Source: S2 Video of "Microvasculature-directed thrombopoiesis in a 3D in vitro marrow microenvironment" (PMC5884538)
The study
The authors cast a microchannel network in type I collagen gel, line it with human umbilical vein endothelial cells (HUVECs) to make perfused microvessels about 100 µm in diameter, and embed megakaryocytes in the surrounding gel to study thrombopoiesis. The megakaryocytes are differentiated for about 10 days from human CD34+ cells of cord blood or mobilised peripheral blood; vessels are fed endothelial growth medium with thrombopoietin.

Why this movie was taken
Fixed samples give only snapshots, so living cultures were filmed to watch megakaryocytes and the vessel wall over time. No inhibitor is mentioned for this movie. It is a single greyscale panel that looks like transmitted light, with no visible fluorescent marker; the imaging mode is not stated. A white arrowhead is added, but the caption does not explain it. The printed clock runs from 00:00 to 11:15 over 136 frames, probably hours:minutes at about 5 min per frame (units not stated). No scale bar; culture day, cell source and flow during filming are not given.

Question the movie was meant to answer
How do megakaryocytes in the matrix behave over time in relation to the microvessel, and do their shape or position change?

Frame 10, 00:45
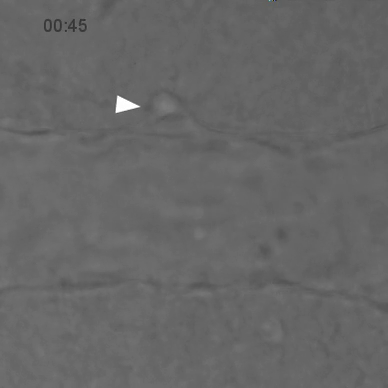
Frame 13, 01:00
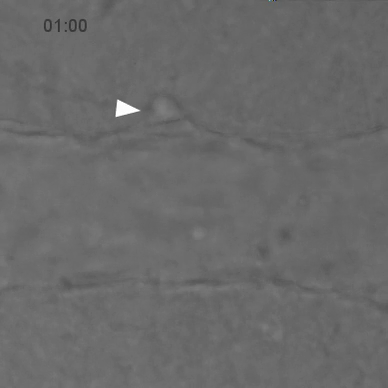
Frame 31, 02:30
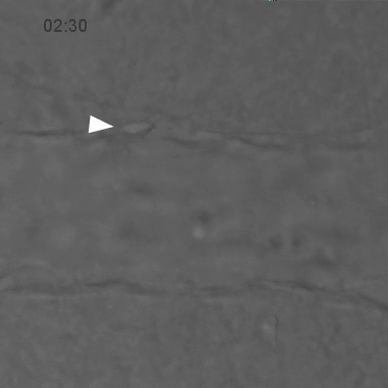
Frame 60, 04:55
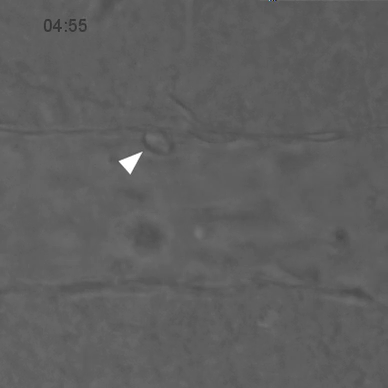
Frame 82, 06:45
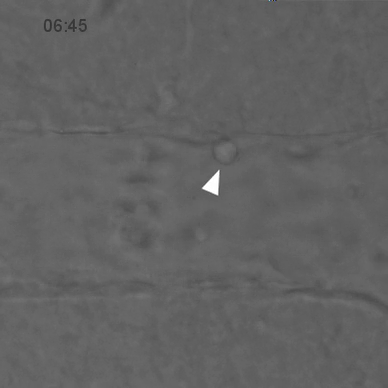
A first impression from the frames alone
Hours of slow flattening end in a step of 5 minutes or less, when the wall-level lens is replaced by two smooth lobes that later merge. Seen: the marked cell thins to a faint lens on the matrix side by 02:50. At 03:10 there are two rounded lobes, one level with the wall and a bright smooth one reaching well into the vessel outline. The lobes draw together and become one oval by 04:45-04:55. Inference: an endothelial gap may open suddenly and let a pressure-driven, bleb-like leading lobe through, so gap opening would set the pace, not cell crawling. An alternative is that a luminal cell landed there. A more speculative one is that the lobes are a regressing furrow, since megakaryocytes are known to abort cytokinesis during endomitosis. The preceding shape is a flat lens, not a mitotic sphere, which weighs against that.

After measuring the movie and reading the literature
Flattened marrow cell seems to enter vessel abruptly
In one film, a presumed platelet-making cell thinned for about two hours against the outside of an artificial blood vessel, then between two pictures five minutes apart a two-lobed body replaced it at the wall and just inside; the same cell probably entered, but it carried no label, and no hole or force was seen.

What cannot be tested comes first. The cell is unlabelled, in one focal plane, at five-minute steps, so its identity across the step is inferred and the cause (gap opening, pressure) is untested.

A megakaryocyte that enters a vessel must pass a living wall. In S2, 1 of 1 marked cell spreads along the outside of the lining and thins for about two hours, its in-focus area falling from 379 to 85 px. Five minutes later, with consecutive stamps and negligible drift, the lens is gone. One body lies level with the wall and a rounder one about 20 um deeper, by an inferred scale. Together they cover 80-89% of the earlier cell's area at four thresholds. The local change is 5.55, against 1.2-2.9 before; none of 1,247 other wall samples reaches 5.0. The observation stands.

The two smooth lobes last one frame. The body is then Y-shaped, three-lobed, a streak, and a large lobe with a shrinking bud, before an oval by frames 58-60 and a sphere by about 65.

The best reading is that the same cell crossed. The lens goes exactly when the lobes appear, and none is seen outside again at that spot. Several results speak against certainty. Four of 570 lumen samples show equally abrupt steps, one under the marked cell, and an object appeared nearby one frame earlier, so a landed luminal cell remains possible. Much of the cell had already left focus. Wall-line darkness did not decide the matter. A cytokinetic furrow is unlikely.

The other two movies are probably one field at two focal planes. There, a lobed body also appears just inside the wall in one frame, but in S3 the lens-like body outside stays. Another cell in that field crosses gradually, over about 50 minutes, as a streak. So of three candidate entries, one shows the full step, one is ambiguous and one is gradual. Abrupt entry is not a rule, and the first reader's pace-setting gap is a possibility for one cell only.

The paper reports entry into the lumen and shows pores and fixed stages, with no timing or shape sequence. Fixed mouse tissue shows stretching then rupture of the endothelium; mouse imaging shows large protrusions and whole-cell passage without RhoA. What is left as new is the time course in one cell: a new case of a known process.

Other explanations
1. A luminal cell or doublet landed there and hid, compressed or defocused the lens cell. About 0.2. For: 4 of 570 lumen samples show steps of 5.0 or more, one beneath the marked cell at 39->40; a luminal object appeared nearby one frame earlier; in S3 the lens-like body stays after the lobes appear. Against: in S2 the lens goes exactly then, the upper lobe lies at wall level, and no lens reappears. A new matrix body near (165,105) from frame about 62 follows a separate streak seen from frames 45-46, so it is unlikely to be the lens.

2. Mainly a focal change: the cell was already through or out of plane. About 0.08 as the whole cause, more likely a contribution. For: prior loss of in-focus area, grey area beneath. Against: matrix change and drift ordinary at that frame, lobes at a new luminal position.

3. Regressing cytokinetic furrow. About 0.02. A flat lens not a mitotic sphere comes first, then three or more irregular lobes.

4. Spliced or missing frames. Under 0.02: stamps consecutive, background continuous.

Within the best explanation, passive pressure through a sudden gap and active squeezing through a pore cannot be told apart.

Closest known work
Nearest opened: PMC5884538 (source; same movie). Same: entry of megakaryocytes into the lumen, pores, fixed stages. Left as new: the time course in one cell, i.e. thinning, replacement within 5 min, over an hour of lobed shape, rounding.

PMC8063926 (opened, passages): fixed mouse EM; engulfment of a large protrusion, massive stretching, then endothelial rupture and transcellular pore. Offers a structural basis; no live timing.

PMC6211653 (opened, passages): mouse megakaryocytes enter sinusoids mostly as large (>3 um) protrusions; 30-min intravital stacks show length rising with surface area, attributed to internal membrane extrusion. No whole-cell step in the passages read.

PMC5481742 (opened, passages): intravital passage of whole RhoA-null megakaryocytes into sinusoids. Whole-cell passage is the same; mutant mouse, no such shape sequence in the passages read.

PMC8331046 (opened, passages): breast cancer cells entering and leaving solid HUVEC cords over tens of minutes to hours; no lumen.

PMC6102203 and PMC5527048: search summaries only.

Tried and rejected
Clock, drift and splice checks found no artefact. A first base-rate scan gave NaNs and a first local trace was contaminated by the arrow; both were discarded. The arrow-masked, movie-wide ranking put many arrow-edge and moving-cell changes above the step, so it was replaced by an arrow-free same-size-box base rate. Wall-position tracking by darkest row jumped between two wall lines, so pressure or diameter change is neither shown nor excluded. Wall-line darkness over the body was not decisive. Bright-pixel counts in S1 rise with the arrow's arrival at frame 26, and in S3 came out against a repeat of the lens vanishing. Whole-frame correlation of S1 and S3 was unreliable; template matching supports, without proving, the same field. A furrow literature search gave no live megakaryocyte comparison.

